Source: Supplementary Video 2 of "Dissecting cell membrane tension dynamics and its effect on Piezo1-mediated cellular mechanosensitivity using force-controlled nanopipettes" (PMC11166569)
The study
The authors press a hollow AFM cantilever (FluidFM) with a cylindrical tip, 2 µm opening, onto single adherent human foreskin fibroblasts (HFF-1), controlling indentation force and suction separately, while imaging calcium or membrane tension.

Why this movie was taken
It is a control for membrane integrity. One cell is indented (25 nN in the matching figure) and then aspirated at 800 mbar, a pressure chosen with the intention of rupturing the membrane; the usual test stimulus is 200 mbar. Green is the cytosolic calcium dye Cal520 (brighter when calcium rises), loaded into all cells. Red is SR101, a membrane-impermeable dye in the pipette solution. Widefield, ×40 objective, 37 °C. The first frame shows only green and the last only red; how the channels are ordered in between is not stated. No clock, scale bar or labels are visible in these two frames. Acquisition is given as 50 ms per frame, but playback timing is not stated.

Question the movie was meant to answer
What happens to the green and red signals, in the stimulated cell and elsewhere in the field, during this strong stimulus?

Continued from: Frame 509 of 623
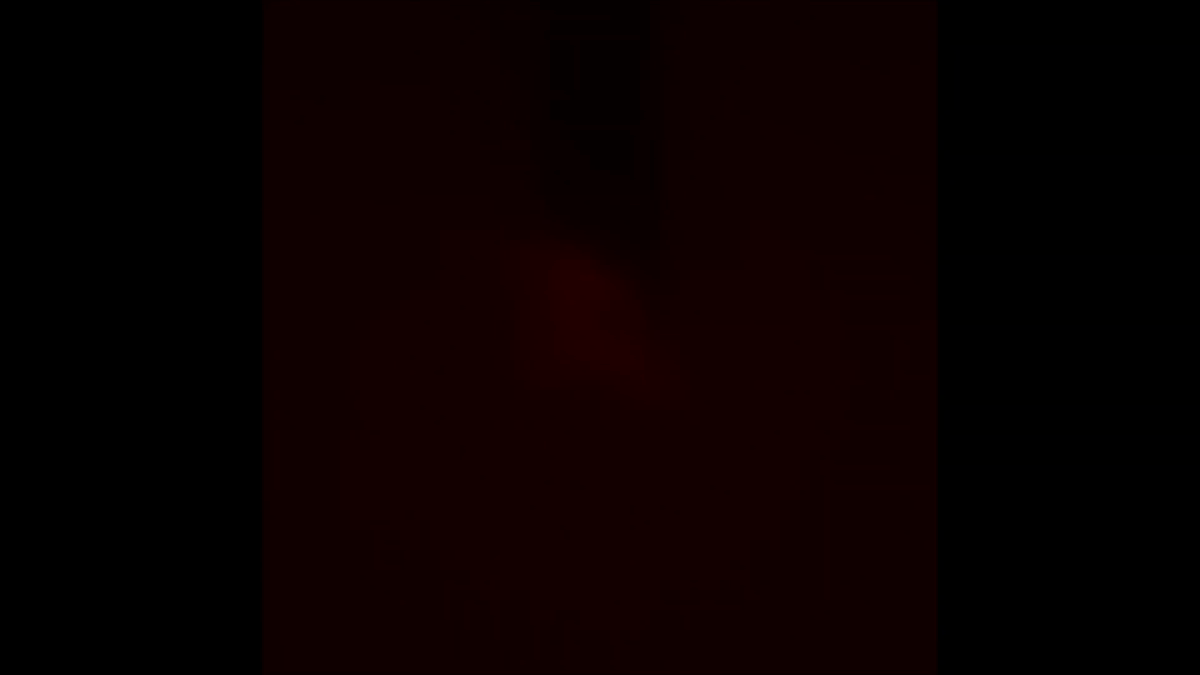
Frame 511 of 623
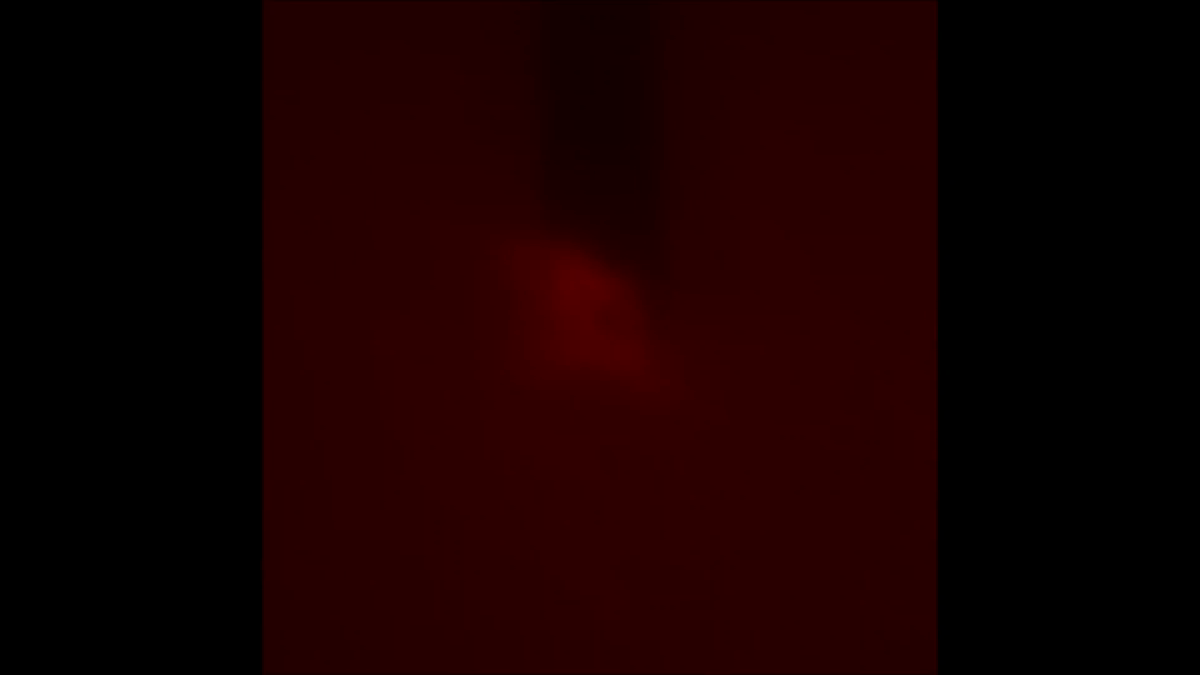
The target fibroblast shows no clear new SR101 uptake over this interval. Its signal rises about two and a half times, but the haze around it rises almost as much, and even the cantilever's shadow brightens, as expected if the display is still fading in.

The better view strengthens the case for a breach: SR101 spreads through the target's body and tapers along its length, while neighbours, including the calcium-loaded adjoining cell, show no comparable signal. Surface binding or cell thickness alone should affect them too, although dye sticking near the tip remains possible.

Suction should pull fluid out of the cell, so pipette dye probably entered by diffusing against that flow, after pressure eased, or from dye already leaked into the bath. A dimmer patch inside the target's edge lies right beside where the Cal520 spot sat and the calcium surge began. Tissue displaced or drawn up by the tip is therefore a likely reading, though the nucleus or another organelle could also exclude dye.

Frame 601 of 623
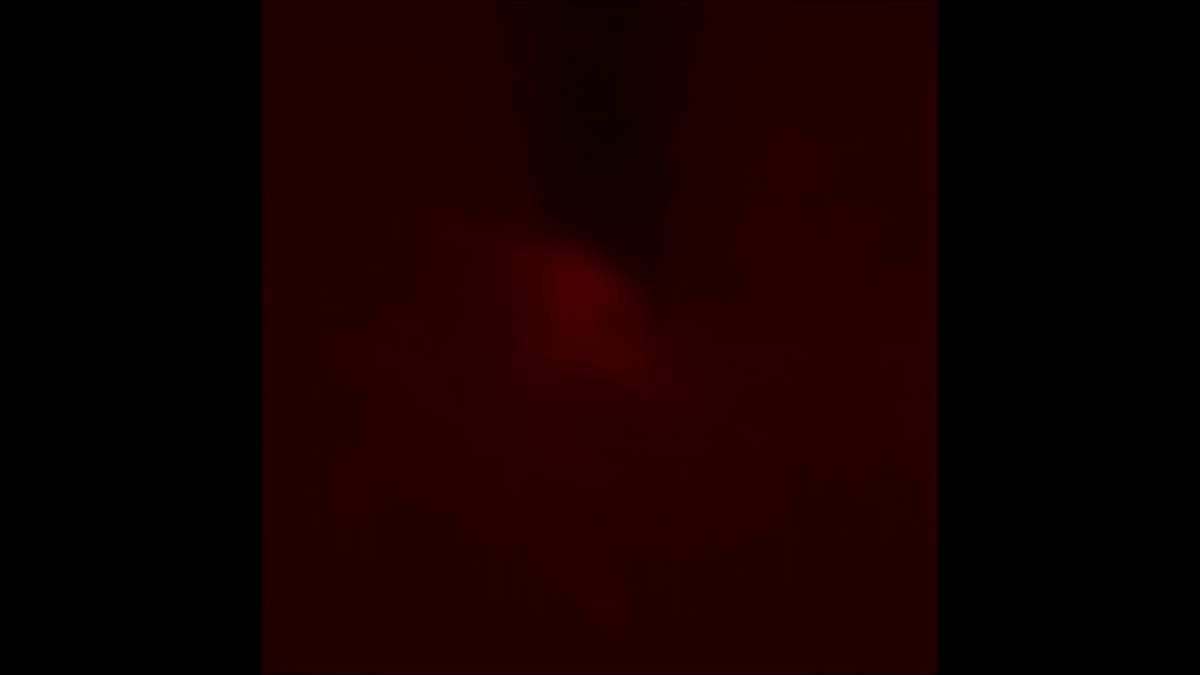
The target fibroblast takes up no visible further SR101. Its signal keeps the same shape and dims by about 15%, and the surrounding haze and the cantilever's shadow dim by nearly the same fraction, so the cell's brightness relative to the bath hardly changes. That shared decline fits bleaching or a change in illumination better than dye draining from the cell.

With an open tear beside a dye source, SR101 should keep accumulating. At 50 ms per frame this is about 4.5 s, so the cell may already be near balance with its surroundings, suction may be holding dye back, or the tear may have resealed. Lung cancer cells close 2-µm probe punctures within tens of seconds once the probe is removed [PMC9029135], but nothing here shows closure.

A breach remains the best reading, although entry itself is never seen. The dye is steady and cell-shaped, unlike a plume spreading from the tip, and bleed-through is unlikely because the saturated neighbour stays dark here.

SR101 stays undetected in the two calcium-responding neighbours. It is probably small enough to cross some gap junctions, but slow, dilute transfer could go unnoticed, especially in the neighbour shaded by the cantilever, so this does not rule out coupling.

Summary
A resting fibroblast keeps cytosolic calcium far below the level outside, so open tension-gated channels or a torn membrane let calcium rush in. Times assume 50 ms per frame and continuous playback.

Until about 13 s (frame 255), the target showed only a weak, shifting local Cal520 spot near the suspected pipette site. Calcium then surged from there and spread through the body, saturating the signal within seconds. This was probably the suction step, though no pressure readout confirms it.

Two contacting neighbours responded later: the cell with the thin process at about 18 s, and the adjoining fibroblast from its contact side at 19–19.5 s, rising steeply until about 22.5 s. Both stayed high to about 25 s, while the target's saturated area shrank by about a tenth. Two distant cells at the field's edge also brightened, one from about 17 s and again later, the other from about 18 s. The cells between them and the target stayed flat.

After a short blank the view switched to SR101, which marked the target's body and, after a fade-in, dimmed slowly together with the bath. Together these suggest a breached membrane and a signal relayed to touching neighbours.

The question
Largely answered. Cal520 rises strongly and persistently in the target, then in two contacting neighbours, and weakly (about 30–50%) in two cells at the field's edge whose link to the stimulus is unclear. Other cells show no clear response beyond the target's glare. SR101 signal is clear only in the target (frames 511–601), which supports a tear, since this dye should not pass through Piezo1.

Cal520 bleed-through is unlikely: the saturated neighbour shows no SR101 signal, nor do strongly responding cells in the study's intact-cell and high-indentation recordings when that channel first appears, assuming comparable settings. Surface dye or hemichannel entry remains possible.

The SR101 section has no pre-stimulus view and starts with a fade-in. Entry is therefore never seen and cannot be timed against the calcium surge. Saturation hides peak calcium and modest dye loss. The movie cannot separate a tear's contribution from Piezo1 influx or store release.

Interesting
1. The strong secondary responses occurred in the two cells that appear to touch the target, after 5–7 s and from the contact inward. This suggests gap-junction transfer of IP3 or calcium; I am moderately confident. In astrocytes, gap junctions carry persistent rises near a touched cell and ATP carries transient ones farther out [PMC5640625]. ATP trapped beneath the cantilever could also have reached the cell lying under it. Compare connexin-43 knockdown or carbenoxolone with apyrase or P2-receptor blockers.

2. Two edge cells brightened although nearer cells did not, one of them before the touching neighbours and twice. Neither had done so in the 16 s before. Spontaneous oscillation, sparse ATP sensitivity or connections outside the view could explain it; confidence in any is low. Record a wider field and sham contacts without suction, with and without apyrase.

3. The target kept most of its saturated Cal520 area, and its SR101 signal stayed constant relative to the bath over about 4.5 s. The tear may be small or resealed, or suction may hold dye back; confidence is low. Record both dyes simultaneously, add a second impermeable dye at set delays after releasing suction, and compare low external calcium, which should impair repair, using SR101 entry as the readout.

